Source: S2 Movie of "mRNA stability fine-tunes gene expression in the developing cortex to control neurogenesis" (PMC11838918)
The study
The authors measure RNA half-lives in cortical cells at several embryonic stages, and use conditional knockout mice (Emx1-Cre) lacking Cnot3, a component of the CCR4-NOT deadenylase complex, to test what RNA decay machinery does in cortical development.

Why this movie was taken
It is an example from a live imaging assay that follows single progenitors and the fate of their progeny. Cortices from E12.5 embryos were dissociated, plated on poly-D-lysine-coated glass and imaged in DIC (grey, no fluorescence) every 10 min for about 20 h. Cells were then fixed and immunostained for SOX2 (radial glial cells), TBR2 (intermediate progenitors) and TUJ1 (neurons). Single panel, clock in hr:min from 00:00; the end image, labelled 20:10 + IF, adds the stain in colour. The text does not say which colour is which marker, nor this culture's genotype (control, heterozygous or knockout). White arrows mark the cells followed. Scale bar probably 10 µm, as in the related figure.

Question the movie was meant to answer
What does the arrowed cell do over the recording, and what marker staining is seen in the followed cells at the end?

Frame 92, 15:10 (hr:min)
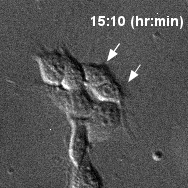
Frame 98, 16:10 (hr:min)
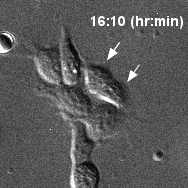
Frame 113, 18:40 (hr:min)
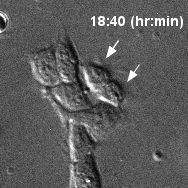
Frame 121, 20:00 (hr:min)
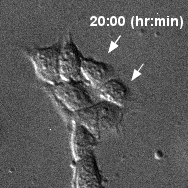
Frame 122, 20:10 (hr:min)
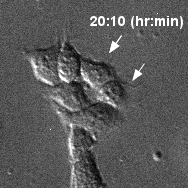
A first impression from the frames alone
The inner sister may have built a neurite along a SOX2-positive neighbour, and DIC may have credited it to the neighbour. Seen: in the stained frame the sisters' cytoplasmic signal leaves the inner sister, follows the flank of the newcomer's inner progeny and passes its free edge. Seen: at 15:10-15:20 a sharp linear ridge runs from the junction of these two cells along that same flank, just before the long taper of 16:00-16:10; pointed tips persist there to 20:10. Inference: part of that taper, or a fibre along it, may belong to the inner sister. A lasting neurite guided by a progenitor would then have been present for hours, which challenges my notes' reading that the sisters made mostly brief processes and that the taper belonged to the newcomer's progeny. Established: young cortical neurons can grow along radial glial surfaces. The alternative is a later neurite growing along an existing edge.

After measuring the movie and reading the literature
Young neuron's thin fibre hugs a neighbouring progenitor
In the final stained image one newborn neuron has a thin tubulin-stained fibre lying along the edge of a neighbouring stem-like cell, but whether it had been there for hours is about even odds, and the big tapering point seen earlier looks like the neighbour's own.

First, what could not be tested: the raw TUJ1 channel and a membrane label are missing, so the fibre's age and any guidance by the neighbour stay open. This is one cell in one movie.

The movie follows a progenitor that divides at about eight hours into two daughters. Both end positive for TBR2 and TUJ1, the intermediate-progenitor and neuron markers. Had the inner daughter built a neurite along a SOX2+ neighbour that the grey movie hid?

The end point is seen. In the stained frame a narrow TUJ1-coloured fibre leaves the inner daughter, follows the flank of the SOX2+ neighbour and passes its free edge. Its signal is about 50 or more along most of its length, against 5-9 beside it. The clear part is about 12 um. One of three TUJ1+ cells in view has such a fibre. The stained frame is offset by about 11 pixels; after an approximate correction the fibre ends at the pointed tips seen at 20:10, which may therefore be partly the daughter's.

The history is uncertain. The line at 15:10-15:20 is mainly the border of a cell born less than an hour or so earlier. The long taper that follows is two-sided and continuous with the SOX2+ cell, so it is most likely that cell's own.

A thin bright rim lies outside the flank from 16:10: mean 16.7, and over 16 in 14 of 25 frames. Five control edge sets gave -9.4 to 8.1, with at most 4 of 25 frames over 16. One control went against this: the neighbour's mother cell earlier in the movie showed as strong a rim in 15 of 28 frames. That path ran along its contact with the arrowed cell, and its free top gave only 4.9, but it shows that contact and shape can produce a rim. The flank's rim is also weak or missing in 11 of 25 frames. A bead at 16:40-17:10 and the daughter's outline reaching up the flank at 18:00 fit a fibre by eye. I put a fibre there from about 16:10 at 45%, and already at 15:10 at 20%.

The biology is ordinary. Tubulin-positive neurites appear within an hour in basal progenitor daughters (PMC2398773), young neurons use radial glia as a substrate (PMC5472699), and early neurites turn to nearby contacts in culture (PMC3681759). The source paper prints the fibre in Fig 7D without describing it. S1 Movie has no TUJ1+ cell body, so repetition cannot be tested. What remains new is a single example.

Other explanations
1) Late neurite, grown along the existing edge in the last 1-2 h (about 40%). For: rim missing at 17:50-18:00; no live label. Against: rim above most controls from 16:10. 2) The rim is an optical edge effect of a thin tapering or contacting cell (about 40%, overlaps with 1). For: tapering bottom cell 8.1 with 4 of 25 frames over 16; newcomer at contact 11.3. Against: flank still twice the tapering cell. 3) Whole taper was the sister's (under 5%). Against: continuous with the SOX2+ soma. 4) Colour bleed, compression or the neighbour's own TUJ1 (about 5%). Against: neighbour 4-5 versus about 50 on the fibre, and a DIC trace in the same frame. 5) Axon from outside the field (about 5%). For: faint tail continues up. Against: brightest at the sister's soma. 6) Strand pulled out as cells shrank during fixation (about 10%). For: cells look rounder afterwards. Against: passes beyond the neighbour and is TUJ1-rich.

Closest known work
Nearest opened: PMC2398773: live Tubb3-membrane-GFP in E10.5-12.5 slices; signal in basal progenitor daughters on average 45 min after mitosis, in neurites as early as 12 min. Same: paired daughters with early tubulin-positive neurites. Differs: slices, and no following of a neurite along one newborn progenitor. PMC3681759 (opened): in embryonic mouse neurons in culture, first buds and polarity markers turn to physical contacts (pillars, not cells). PMC5472699 (review, opened): neurons migrate on radial glia; cites Xu et al. 2015 (PMC4623227, tried, not available), where contact directs the axon to the opposite side. Here the fibre is on the contact side, identity unknown. PMC1950908 (opened): interneurons use radial glial strands as guides. PMC4231986 (opened): review of migration and early axon growth. Left as new: only one example of a fibre on a recently divided SOX2+ cell's flank in sparse culture.

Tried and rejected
The 15:10-15:20 line as a neurite: mainly the new cell's border. The taper as the sister's: rejected. Overlay without registration: fibre about 11 px too high. First rim measure used one straight normal; replaced by local normals. S1 edge as control: dark depth only -18, unusable. Newcomer right edge at frames 40-67 as control: gave as much rim as the flank (15 of 28 frames), then found to follow a contact edge; kept in the report as adverse. Automatic taper length failed. My earlier use of S1 as firm support for the taper's owner is withdrawn to weak support.

